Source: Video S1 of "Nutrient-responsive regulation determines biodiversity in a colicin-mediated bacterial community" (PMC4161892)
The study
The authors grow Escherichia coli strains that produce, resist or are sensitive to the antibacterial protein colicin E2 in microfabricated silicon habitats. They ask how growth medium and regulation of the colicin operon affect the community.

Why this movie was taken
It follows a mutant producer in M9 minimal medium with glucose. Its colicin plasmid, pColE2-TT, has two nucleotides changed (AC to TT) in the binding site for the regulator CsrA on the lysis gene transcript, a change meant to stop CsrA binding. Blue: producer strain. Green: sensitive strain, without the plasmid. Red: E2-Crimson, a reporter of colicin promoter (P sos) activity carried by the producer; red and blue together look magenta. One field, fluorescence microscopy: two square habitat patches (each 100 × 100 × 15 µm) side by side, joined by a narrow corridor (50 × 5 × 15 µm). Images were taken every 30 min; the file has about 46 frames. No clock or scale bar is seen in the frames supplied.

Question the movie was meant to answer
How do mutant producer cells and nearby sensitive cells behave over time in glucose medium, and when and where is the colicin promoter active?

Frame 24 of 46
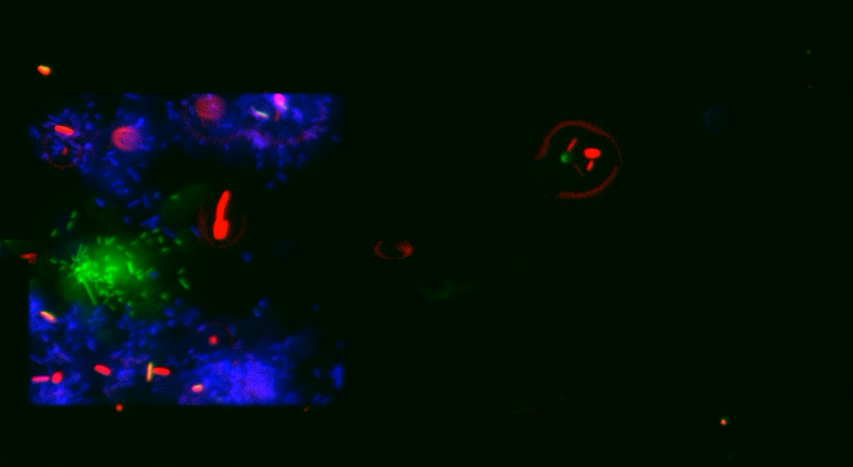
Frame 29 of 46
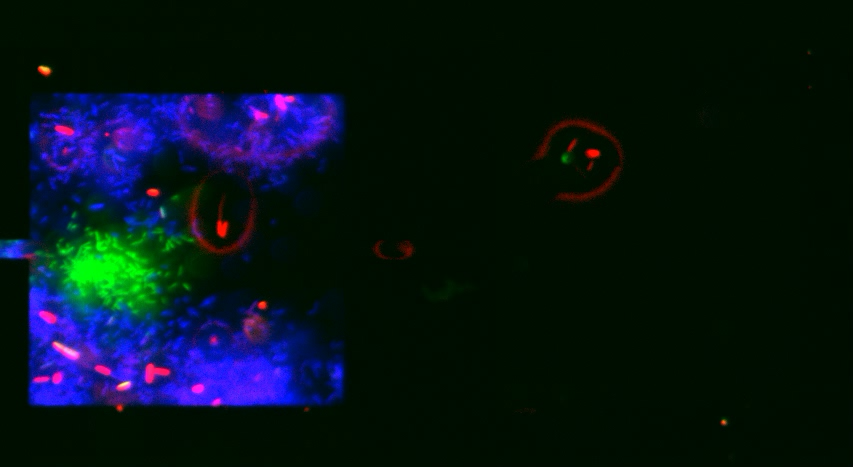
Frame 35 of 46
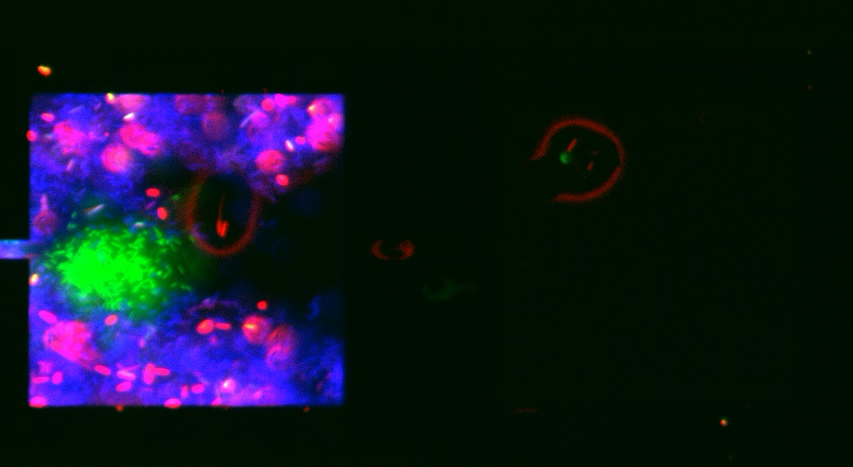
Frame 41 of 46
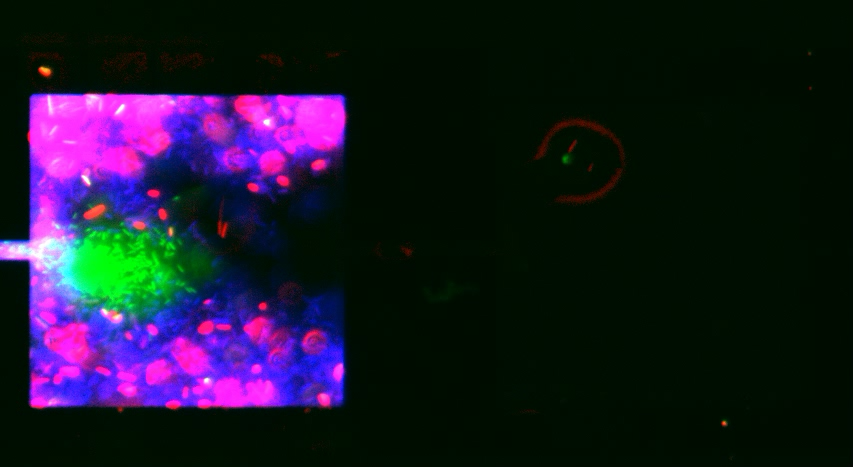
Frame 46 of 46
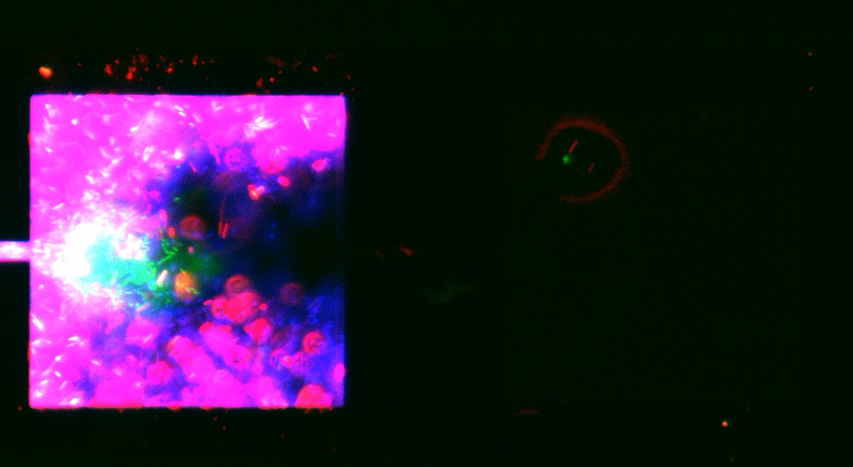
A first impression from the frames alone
A dispersal event seems to travel from the central ring into the corridor, dissolving rings in sequence. Seen: the central ring is sharp at frame 35, fades by 37 and is almost gone by 39–40. Diffuse E2-Crimson spreads from it toward the corridor in frames 37–38. A faint haze lies beside the corridor arcs at frame 39, and those arcs, stable for about ten hours, largely disappear by frames 40–42. The neighbouring patch's ring stays bright to frame 46, so bleaching or a display change does not explain the loss. Inference: something spreading from the crowded patch, such as a pH or redox change, protease, lysis product, fluid flow or swimming cells, may re-dissolve retained protein. That would turn a local store of released protein, possibly including colicin, into a late pulse.

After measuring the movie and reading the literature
Red protein rings dissolve in order, one chamber
In one crowded chamber, two red halos that had sat for hours around toxin-making bacteria faded one after the other, while faint moving bands of red crossed the open space, entered the corridor and entered the thin slit above.

The tests that would name the cause (pH dye, flow tracer, binding, replicates) cannot be run on this movie, and everything below is one event in one field.

When a colicin producer bursts, its contents should diffuse away within minutes. Here the red reporter stays for hours as halos around induced and lysed producers. The first reader saw two of them vanish late, in order. That is right: 2 of 3 halo structures are lost. Relative to the kept ring in the next patch, the central ring holds to frame 36 and then falls from 1.66 to 0.75 by frame 40. The left corridor arc still reads 0.46 in frame 39, then 0.26 and 0.14. Haze fills the corridor up to the arc in frame 39, before the arc falls, and a faint signal lies beyond it in frame 40. A red band also crosses the open gap in frames 35-39, speeding up from about 6 to 28 µm/h and leaving darkness behind, and red moves into the top slit in frames 38-40. Neither cell colour bumps in the haze, and drift is small.

Several results go against a simple outward wave. The bottom slit stays empty, so red enters 2 of 3 readable exits. The central ring fades left side first, by less than one frame, while the mapped band comes from the upper right; one front does not explain both. The far ring's apparent dimming, and the dip of the right corridor spot, recover after correction by a fixed bead, so the sequence stops at the left arc. Blacks are clipped, so disappearance means below threshold.

What could move this way? Free protein spreads too fast to keep a narrow band for two hours, so the material must be bound, particulate or gel-like, or the band marks a moving chemical boundary (inference). I still put loosening of retained protein by a condition from the crowded producers first, at about 40%. Fresh lysis spreading as slow debris is next (27%), then slow one-sided flow (18%), which the uneven exits favour.

The paper uses the movie to show that mutant producers lyse in glucose. A faint ring is visible, unremarked, in Fig 6C, whose traces stop about when the event begins; Fig 5 counts reporter only inside cells. The nearest paper I opened orders colicin E2 lysis in space, but the passages read have no stored protein released again. What is left as new is the ordered late loss with moving bands; its cause and any toxin transport remain untested.

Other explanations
1. Late wave of fresh lysis, spreading as aggregates, vesicles or DNA-bound protein, with ring loss partly coincident: about 27%. For: red rises steeply from frame 33 and haze starts at the upper colony; Fig 5C shows mutant cells in glucose still gaining reporter late. Against: does not explain old halos fading in order.
2. Slow outward flow, possibly one-sided (top slit and right corridor but not bottom slit): about 18%. For: uneven exits; the field shifts 3-4 px in frames 42-45. Against: drift 1 px or less and out-of-focus blobs fixed during the event; nm/s flow would be blurred by diffusion of free protein (inference). Stuck cells cannot exclude slow flow of heavy debris.
3. Diffusiophoresis of protein or debris: about 8%; no test here.
4. Quenching or proteolysis alone: about 3%; cannot make a bright band in dark space.
5. Swimming producers: about 2%; no blue or green bump, though induced cells with little blue are not strictly excluded.
6. Bleaching, focus, display: about 2% for the ordered loss. A display or brightness dip does explain the apparent fading of the far ring.

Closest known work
Nearest opened: PMC7372221 (passages). Same: E. coli colicin E2 self-lysis imaged by reporter efflux, with spatial order set by a diffusing factor. Differs: agar, incoming competitor toxin; the passages read report no retained extracellular halos and no later re-release. Left as new here: ordered late loss of 2 halos with moving red bands.
PMC4353708 (keyword query only, no match; abstract): single-cell timing and amount of colicin E2 release.
Not opened, abstracts only: PMC4834629 (explosive lysis in Pseudomonas biofilms); PMC9661530 (protein diffusiophoresis). Other searches gave no match in titles or abstract openings.

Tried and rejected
Drift or lid shift (1 px or less through frame 40). Global dimming for the two lost halos. Real loss of the far ring and of the right spot: rejected, both recover after bead normalisation. Central ring as sole haze source (arrival map starts at the upper colony; budget rough). My own claim that all ring sides fade alike: replaced by left-before-right. Outflow in every direction: rejected, bottom slit empty. Cells as the haze. Toxin pulse on sensitive cells (confounded). First 'bottom' sector picked up the filament and was redone. A check failed on a missing module.

